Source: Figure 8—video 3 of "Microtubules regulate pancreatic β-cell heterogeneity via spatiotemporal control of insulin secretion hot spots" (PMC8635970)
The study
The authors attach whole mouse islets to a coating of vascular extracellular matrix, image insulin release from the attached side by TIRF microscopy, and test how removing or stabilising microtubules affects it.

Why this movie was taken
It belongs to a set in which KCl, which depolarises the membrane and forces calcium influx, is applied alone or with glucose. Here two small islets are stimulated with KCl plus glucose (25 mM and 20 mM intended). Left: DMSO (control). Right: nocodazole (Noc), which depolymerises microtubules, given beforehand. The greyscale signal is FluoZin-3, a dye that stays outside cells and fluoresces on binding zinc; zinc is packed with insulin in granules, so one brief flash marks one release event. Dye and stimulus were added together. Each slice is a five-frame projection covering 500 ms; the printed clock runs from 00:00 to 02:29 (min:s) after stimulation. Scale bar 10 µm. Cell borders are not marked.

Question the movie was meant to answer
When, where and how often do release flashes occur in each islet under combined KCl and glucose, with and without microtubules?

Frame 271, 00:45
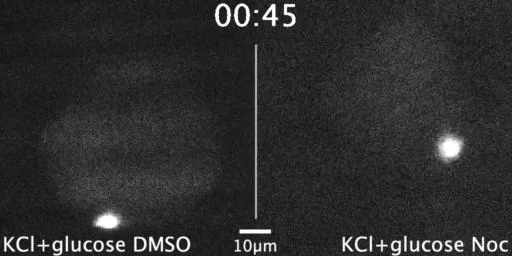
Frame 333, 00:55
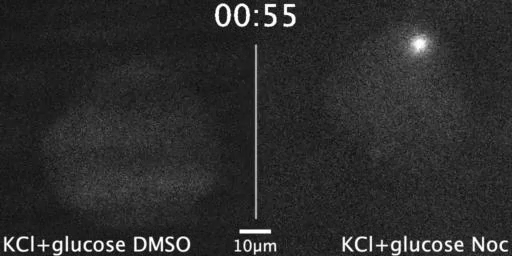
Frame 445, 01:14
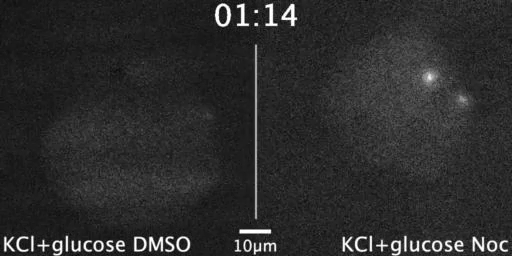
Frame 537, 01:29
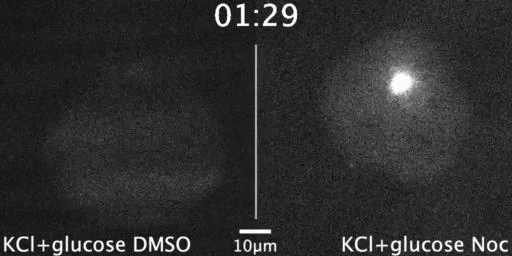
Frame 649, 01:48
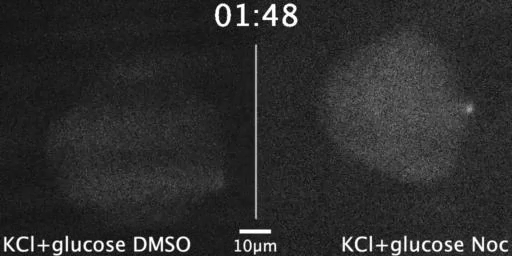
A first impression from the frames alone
Release is sustained without microtubules, although early rates match the control. Seen: both islets flash at similar rates until about 00:45 (notes: about 37 and 39). The control then becomes sparse (about 23 more) while the nocodazole islet keeps firing from widely separated sites (about 89 more). The difference lies in how release is maintained, not in its onset. Known: early depolarisation-evoked release draws mainly on docked, primed granules. Inference: microtubule loss may leave that first pool unchanged but let the membrane refill faster or lose fewer granules to withdrawal. A longer calcium rise, or simple islet-to-islet variation, would look the same.

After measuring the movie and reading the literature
One drug-treated islet keeps releasing longer than control
In this pair of small islets the one without microtubules kept releasing insulin while the control ran down; a second pair also shows more late release without microtubules but a larger first burst too, so the matching start is a feature of one pair, not a rule.

First, what could not be tested: early and late rates for each of the authors' islets, granule movement and calcium under KCl plus glucose. One claimed part, the unchanged start, came out against the reader in the only other pair.

Beta cells release a burst of insulin when calcium enters, then release more slowly as docked granules are replaced. The reader saw two islets start alike and then part, and proposed that microtubules limit refilling but not the first pool.

The counts are right. I find 46 control and 44 nocodazole flashes before 45 s, then 29 and 102. The late excess survives all twelve threshold and cut-off combinations, late sensitivity works against it, and attached areas are similar.

The equal start is fragile. The control falls from 88 to 8 events/min while nocodazole stays near 50-66; the curves cross, and the early ratio runs from 0.72 to 1.28 with threshold. The nocodazole panel changes display scale at 00:14, its footprint appears only from about 20 s, and the islet slides about 6 um. Correcting for that puts 53 rather than 30 of 101 late events in recurrent clusters; 48 remain scattered.

In the second KCl-plus-glucose pair, nocodazole gives 67 flashes against 23 in the first 30 s, so the early match holds in 1 of 2 pairs. Around 45 s the excess is two-fold on both sides. Yet from 75 to 150 s it is 68 against 21, after equal numbers at 30-75 s (62 and 58), so a late excess is seen in 2 of 2 pairs (cut chosen afterwards). With KCl alone it is absent (5 against 20).

The authors' pooled histogram fits this mixture: nearly equal shares in the first 30 s (about 43% and 45%), a lower nocodazole share at 30-60 s and a somewhat fatter tail at 90-210 s. As nocodazole raises the total, I infer a larger pooled first burst.

The paper already reports more events and hot spots under KCl plus glucose (Fig 8) and longer hot-spot activity under glucose alone (Fig 6). Granule withdrawal along microtubules is its own model. What is left is a slower run-down under KCl plus glucose, plotted there but not stated in the text read.

My conclusion covers two islet pairs: late excess in both, unchanged start in one, mechanism untested. Islet variation and a moving, late-appearing nocodazole islet probably explain the equal start here.

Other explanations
1. Reader's: first pool unchanged, refill faster or fewer granules withdrawn. About 15%. For: this pair; the late tail repeats in video 2 after 75 s (68 vs 21); pooled share at 90-210 s about 18% vs 12%, read by eye. Against: video 2 first burst about three-fold larger, which meets the reader's own refutation test; pooled early share equal with a higher total. Refill and withdrawal untested.
2. Delayed or moving view lowers the early nocodazole count: about 30% as a contributor, overlapping with the best explanation. For: footprint not visible until about 20 s, islet slides about 6 um, visible area grows 10,425 to 15,374 px. Against: bright flashes are visible from 2-5 s.
3. Control loses focus or signal: under 10%. For: its footprint fades after 8 s. Against: median flash signal-to-noise 18.8 early, 23.5 late; injected spots recovered late.
4. Longer calcium rise: about 5%, untested here. In glucose alone, calcium area under the curve did not differ (p = 0.14) and peak amplitude was lower with nocodazole (p = 0.005; Fig 7), which argues against it.
5. Counting or display artefact for the late excess: under 5%. In video 2, recovery of weak (25-level) injected spots falls to about 0 in both panels (0.88 to 0 and 1.0 to 0), so its late counts are minimum counts in both arms.

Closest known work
Nearest: PMC8635970 (source, opened). Same: extra release and hot spots with nocodazole under KCl+glucose, and prolonged hot-spot activity under glucose alone. Left as new: only an explicit statement that run-down is slower under KCl+glucose, already visible as a small difference in Fig 8-figure supplement 1E; the equal start is not shown by the pooled data.
PMC9305484 (review, opened at passages): microtubules restrict secretion in the short term by withdrawing granules; no early/late split in the passages read.
PMC8297875 (opened at passages): 12 h nocodazole enhances glucose-stimulated release and raises the near-membrane insulin share in high glucose; bulk 45 min assay, no onset.
PMC4195697, PMC12582565, PMC10250740: search openings only.

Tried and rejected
- Detection without masking the clock inflated the nocodazole count to about 300; redone.
- Late loss of control sensitivity: rejected by injection.
- Contact-area difference: rejected.
- Only new, scattered late sites: weakened by drift correction, 30 to 53 of 101 clustered.
- Drift elsewhere: control here gains 4 pairs (null up to 5); video 2 gains 4 and 0; KCl-alone DMSO gains 8, not tested against a null.
- 'No timing difference in video 2': true at 45 and 60 s for all thresholds, but at 30 s two of three thresholds give p = 0.02-0.05, with a larger early nocodazole share, and a 75 s cut shows a larger late share; so no single cut describes it.
- In KCl alone, one of twelve cuts gives p = 0.04, towards less late release with nocodazole.
- Limits: no cell borders, so no per-cell rates; events less than 1 s apart at a site may be merged; pooled bars read by eye.

